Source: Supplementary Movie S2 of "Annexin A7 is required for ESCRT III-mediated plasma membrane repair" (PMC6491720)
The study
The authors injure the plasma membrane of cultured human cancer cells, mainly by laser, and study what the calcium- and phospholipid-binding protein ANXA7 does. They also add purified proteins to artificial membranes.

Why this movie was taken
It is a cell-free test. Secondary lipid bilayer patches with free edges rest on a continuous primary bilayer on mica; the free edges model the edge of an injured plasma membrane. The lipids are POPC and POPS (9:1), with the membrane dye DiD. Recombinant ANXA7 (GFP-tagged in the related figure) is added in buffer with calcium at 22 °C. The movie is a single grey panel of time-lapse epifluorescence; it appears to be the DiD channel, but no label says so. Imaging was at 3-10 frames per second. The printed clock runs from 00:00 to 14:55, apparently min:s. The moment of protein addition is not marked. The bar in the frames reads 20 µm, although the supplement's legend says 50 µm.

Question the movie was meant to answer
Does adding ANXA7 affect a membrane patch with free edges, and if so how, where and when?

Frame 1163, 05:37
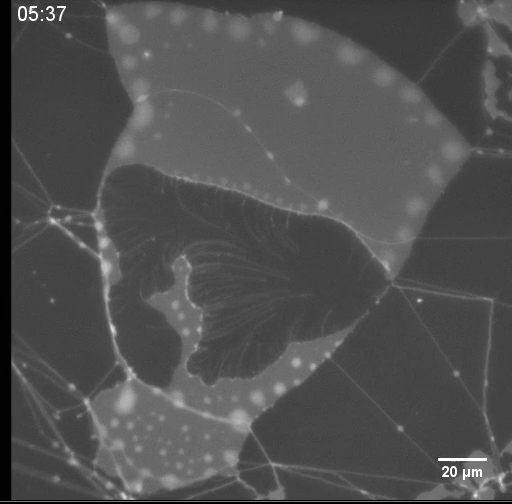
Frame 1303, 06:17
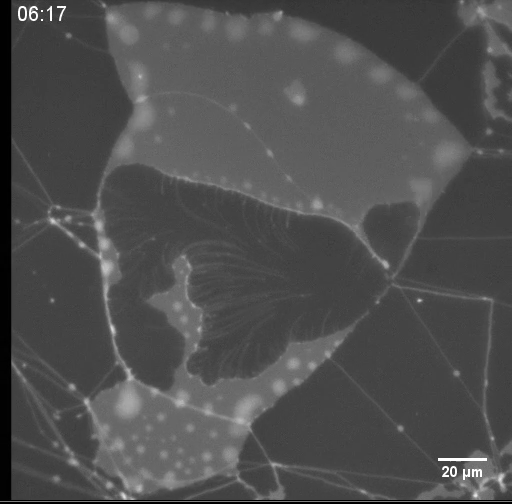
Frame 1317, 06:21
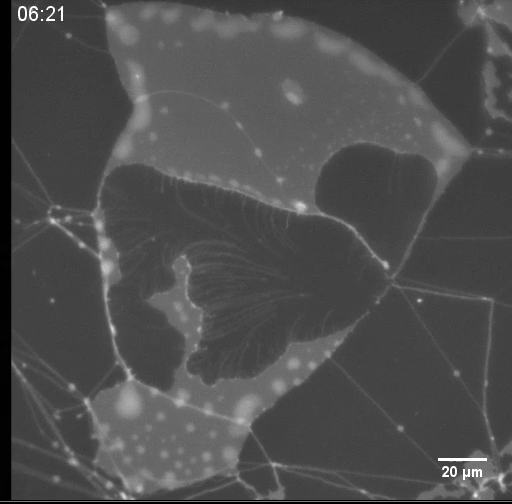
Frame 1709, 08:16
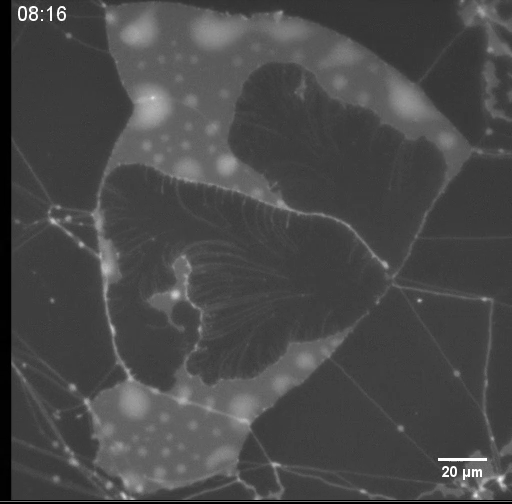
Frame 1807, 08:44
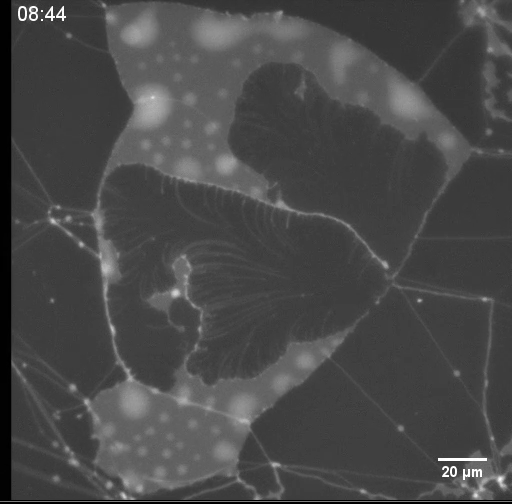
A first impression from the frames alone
Rupture appears to trigger interior lens formation in membrane that had stayed almost lens-free. Seen: at 05:37-06:17 the lower patch is full of interior lenses, while the upper patch interior is nearly bare apart from lenses at its edges and beads on its strand. Within seconds of the second rupture (06:21-06:23) many tiny spots appear ahead of the rim, first on the side near the hole, and by 06:49 lenses fill the whole surviving upper patch. Inference: binding alone had not produced visible lenses there for about three minutes, so the burst probably acted as a mechanical trigger. Compression or a fall in tension may let excess lipid and bound protein collect into lenses, in a front running away from the rim. Slow ANXA7 accumulation that happened to reach a threshold is a weaker alternative, because it does not explain the timing or the start near the rim. The notes record the spots but not the contrast with the bare interior before the burst, nor the possible front.

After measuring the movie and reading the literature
Second membrane tear is followed by new lenses
In one artificial membrane patch exposed to annexin A7, one of four tears was followed within 2-12 seconds by small bright lens-like spots across a region that had stayed smooth for minutes, beginning beside the tear; whether squeezing of the membrane caused it is untested.

What is missing comes first. This is one patch with four ruptures, and only the second is followed by a clean burst of lenses in bare interior. The first left the same interior bare; the last two struck membrane already full of lenses. No annexin-free patch with a hole is available, so the need for ANXA7, and the cause, cannot be tested here.

Within that limit, the first reader's observation is right. A flat patch treated with ANXA7 grows bright lens-like pearls, mainly along free edges. The upper interior stays almost empty: averaging frames reveals no faint precursors in four boxes. One kept frame (1.7 s) later a hole is open. The box beside it holds 22 spots by 5 s; the region to its left fills by 7 s; the two other boxes by about 10 s. First appearance is ordered by distance, at roughly 10 um/s, much faster than diffusion (values). Nearest-first order within seconds makes coincidence a poor explanation.

The mechanism is less certain than the reader proposed. Beads show the sheet moving away from the hole, and the left region has lost about 15% of its area by 12 s. At the moment spots appear there the change is 3%, inside marking error; and a region that does not shrink also gains some spots. Squeezing and a plain fall in tension both remain open.

Rupture alone is not enough. The first hole opened more slowly and came earlier in ANXA7 exposure, and these two reasons cannot be separated. In Fig. 3e a patch riddled with holes keeps a mostly bare interior at 1 min.

The edges give partial support. Five of six edge bands speed up at 190-194 s, just after the first hole is seen at 187.6 s; but all had crept up before, and the one beside the hole speeds up at 182 s. Edge pearls therefore begin without the hole and accelerate around it; lens growth may itself help open holes.

The identity of the spots is inferred. They coarsen like annexin lenses, and edge pearls carry ANXA7-GFP at 4 min, but no GFP image covers the burst, and squeezed bilayers can bulge without protein.

The nearest paper, Boye 2018, says lenses start near edges and that their growth contracts the patch; the source repeats this. What is left as new is one event: a hole followed by outward-ordered lenses in bare membrane. I class it as a new case of a known kind, passive storage of released membrane area. Cutting patches by laser with and without ANXA7-GFP would decide.

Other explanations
1. ANXA7 reaching a threshold by coincidence. For: loading continues; edges showed slow growth before hole 1. Against: no precursor in averaged frames; onset within seconds of the hole and nearest first. About 0.05 as sole cause; likely as a necessary background.

2. Lens growth causes the hole. For: Boye et al. report that lens growth costs area and contracts the patch; edge lenses near the site had merged beforehand; the edge band beside hole 1 accelerates at 182 s, before that hole is seen. This may explain the holes. Against, for the interior spots: they follow the hole. About 0.05.

3. Tension drop without net compression. For: area change at onset is indistinguishable from zero; UC gains spots without shrinking; distant edges respond within seconds of hole 1. Against: spots are denser and earlier in the region that later shrinks. About 0.35; not separable here.

4. Protein-free buckling or water blisters. For: compressed bilayers make such structures. Against: spots coarsen like the annexin lenses; edge pearls carry ANXA7-GFP at 4 min. The no-Ca, no-POPS and ALG-2-only patches stay intact, so they cannot test this. About 0.25.

5. ANXA7 entering beneath the patch through the hole. Against: 60-100 um in under about 10 s is too fast for diffusion; carriage by flow not excluded. About 0.05.

6. Focus, display or splice artefact. Against: the lower patch is steady over the same frames (20-22 spots), no saturation in the patch, frame differences change only with the hole. Under 0.02. My strand-focus control was not clean.

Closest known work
Nearest: PMC6037701 (Boye 2018; text opened; figures and movies not viewed). Same assay; ANXA7/ANXA11 lenses start mainly near edges, coarsen and fuse; lens growth contracts the patch; edge retraction can rupture lenses. Left as new: one event in which a hole is followed by lenses throughout a bare interior, ordered outward. That text, as read, has no such event.
PMC6491720 (source; opened): same lens statements; no rupture-linked lenses.
PMC7226303 (review; opened): summarises rolling and lenses.
PMC4490354 (Kosmalska 2015; opened): fast, local, passive storage of released membrane area in cells, likened to synthetic bilayers. Same physical kind; no annexin or hole.
PMC9733850 (opened): compressed lipid multilayers buckle and delaminate; cites Staykova 2011/2013. No annexin.
PMC3107321 (Staykova 2011): not available, not read. PMC5102442 (double-bilayer rupture modelling): found, not opened.

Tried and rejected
- Rupture as sufficient: rejected; hole 1 left the upper interior bare, Fig. 3e remnant is mostly bare.
- Edge pearls start with hole 1: withdrawn; slow rise earlier in the bands and one break at 182 s.
- Compression shown at onset: withdrawn after the marking-error test.
- Simple ring-shaped front: rejected.
- Dye balance as proof of where hole membrane went: inconclusive.
- First bead tracker and first edge masks: faulty, replaced (a check by 13; a check by 25 and 36).
- Static-strand focus control: not clean.
- Strain at every tile: not possible, too few markers before spots exist.

